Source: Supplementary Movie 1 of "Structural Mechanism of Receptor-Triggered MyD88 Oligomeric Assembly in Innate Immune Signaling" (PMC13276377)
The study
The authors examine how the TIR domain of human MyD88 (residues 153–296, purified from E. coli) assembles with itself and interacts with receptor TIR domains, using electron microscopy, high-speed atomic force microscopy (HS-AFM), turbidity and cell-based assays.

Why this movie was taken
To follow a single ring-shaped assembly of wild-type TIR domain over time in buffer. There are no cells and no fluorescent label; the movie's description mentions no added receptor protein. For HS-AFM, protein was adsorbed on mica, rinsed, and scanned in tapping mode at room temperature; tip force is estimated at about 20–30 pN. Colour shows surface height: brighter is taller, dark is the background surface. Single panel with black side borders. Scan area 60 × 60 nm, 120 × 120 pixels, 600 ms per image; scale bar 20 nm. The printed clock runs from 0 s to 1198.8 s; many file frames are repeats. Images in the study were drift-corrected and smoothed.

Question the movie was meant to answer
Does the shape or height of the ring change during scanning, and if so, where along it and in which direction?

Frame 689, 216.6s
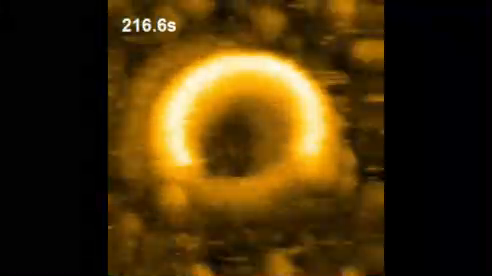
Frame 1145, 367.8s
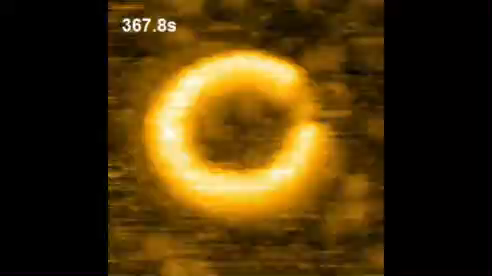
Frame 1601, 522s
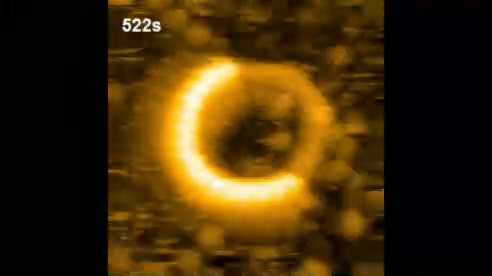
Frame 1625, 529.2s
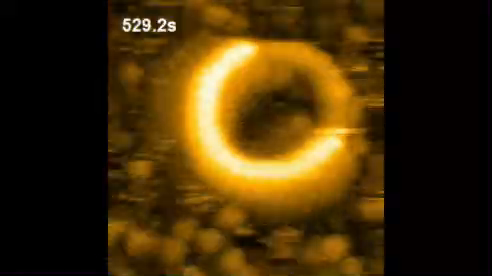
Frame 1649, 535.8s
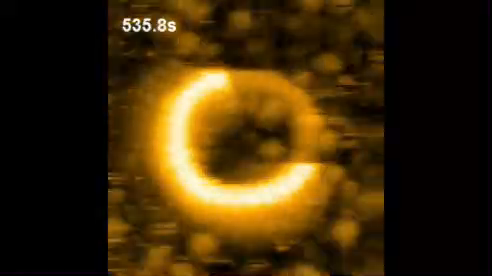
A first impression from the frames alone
The two ends of one MyD88 TIR arc behave differently, so the gap travels counter-clockwise like treadmilling without a described energy source. Frames: one end repeatedly loses and regains height and advances overall. The other pauses or retreats and never clearly regains height. The gap passes from bottom to right to top while the ends change orientation to the scan axis, so a fixed scan-direction artefact is a poor explanation. Arc length changes, so rotation alone fails. Known: MyD88 TIR packs head-to-tail in MAL-nucleated crystals, which gives a strand unequal ends. Inference: a polar assembly with one dynamic end and one mainly losing end. Sustained travel without fuel would need a relaxing, non-equilibrium start or work from the tip. The background does not mention either end polarity or gap travel.

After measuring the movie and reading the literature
MyD88 TIR ring regrows from one end only
In one ring of the immune protein MyD88, one broken end of the upper layer repeatedly loses and regains pieces while the other end almost only shrinks; the source paper already reports this from the same movie, and the gap soon stops travelling and mostly widens.

What failed first: the gap does not keep travelling, so treadmilling is not supported as sustained behaviour. The evidence is one ring. Rotating the scan axis, changing force and pooling rings, the tests the first reader asked for, cannot be done with these files; Movie 3 is too coarse and a bound particle hides one end.

The movie shows a double-layer ring of MyD88 TIR domains whose upper layer breaks open at about 211 s. I unwrapped it into an angle-time map and followed both ends of the tall arc.

The end asymmetry is real in this ring. Between 216 and 712 s, one end gained height counter-clockwise 13 times by at least 15 degrees and lost it 13 times, net +138 degrees. The other never regained that much and lost 165 degrees; at other thresholds the count is 12 or 16 against 0. Between 540 and 712 s both ends face up the image with lower ring ahead, and the count is still 4 against 0, which argues against slow-scan direction as the cause. One exception speaks against a strict rule: an apparent 18-degree reversal of the losing end after 1050 s, when the arc is short.

The gap moves from bottom to right and narrows to about 33-44 degrees by about 400 s. Then the regrowing end stalls near 372 degrees while still flickering, although single-layer ring lies ahead, and the other end retreats to 141 degrees. The gap widens to about 132 degrees; its centre reaches the top mainly through one-sided loss. Recovery after a break plus tip-assisted loss is enough (inference). These images cannot tell new subunits from a displaced piece returning.

The source paper reports the main point. Fig. 5, made from this movie, is titled 'Unidirectional regeneration of the upper ring', marks both ends, and proposes that BB-loop reorganization blocks the minus end. That molecular cause is inferred, not seen. One-ended growth and the same BB-loop argument were published earlier for MAL- and TLR2-nucleated MyD88 TIR crystals.

What remains is small: counts, the stall, and the loss of lower-ring segments after 712 s, which qualifies 'remained intact'. At about 1120 s the arc seems to lengthen from 37.2 to 42.8 nm onto bare surface, but the arc may rotate or change curvature then, so this single event is unproven.

Verdict: real, already in the source paper.

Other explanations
1. Sustained treadmilling. FOR: both ends move CCW during about 216-370 s. AGAINST: cyan then stalls at about 372 deg while pink loses about 100 deg more and the gap grows from about 33 to 132 deg. About 5%.

2. Fixed scan-direction or feedback artefact. FOR: some cut edges lie along scan lines; the cyan ceiling lies where that end faces up the image. AGAINST: with both ends facing up and lower ring ahead (540-712 s), cyan has 4 gains and pink 0. Left-right (fast-axis) asymmetry is not excluded by that window, but in earlier windows cyan also gains at bottom and lower right. About 5% as sole cause; a contribution to losses and the ceiling is likely.

3. Rigid rotation. AGAINST: tall-arc span goes 258, 318, 228 deg. Under 3% before 1050 s; not excluded later.

4. A flap pushed aside by the tip and springing back, without dissociation. FOR: many 20-40 deg swings return to similar positions. AGAINST: net early gain of about 135 deg and no flapping at the pink end. About 10% as the main cause; not separated from subunit exchange by these images.

5. Drift or centring error. AGAINST: pink is steady (sd 1.8 deg) while cyan moves (sd 10.4 deg) in the same frames.

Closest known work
PMC13276377 (source, opened): same movie, same end asymmetry, same polarity explanation. Left over: counts, the matched-orientation check and the plus-end stall.

PMC8110528 (opened): MAL-nucleated MyD88 TIR microcrystals; a substantial number of seeds grow from one end only, with the same argument (EE surface of a newcomer docks on an exposed BB surface; the reverse needs BB-loop rearrangement). Differs: micron crystals, parallel strands, no loss-and-regain of a single ring.

PMC11394124 (opened): TLR2-nucleated MyD88 TIR crystals elongate from one end. Same differences.

PMC7914567 (opened): HS-AFM of FtsZ filament ends; random motion at both ends and no treadmilling on mica. Different protein, uses nucleotide.

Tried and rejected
Sustained treadmilling: rejected; plus end stalls and gap widens. Rigid rotation: rejected before 1050 s. Threshold dependence: asymmetry unchanged at 470, 520, 560 and at minimum steps of 8-15 deg. Ends differ only because they face different ways along the slow axis: rejected by the 540-712 s window, 4 gains v 0. Ceiling set by distance to the pink end: rejected; it stays at 372-375 while pink moves from 42 to 141 deg. Isolated pink jumps at about 285, 327, 480 and 760 s in a check: single-sample tracking glitches, removed by a 5-point median. Late lengthening: left open. Movie 3 as a repeat: tried, not usable.

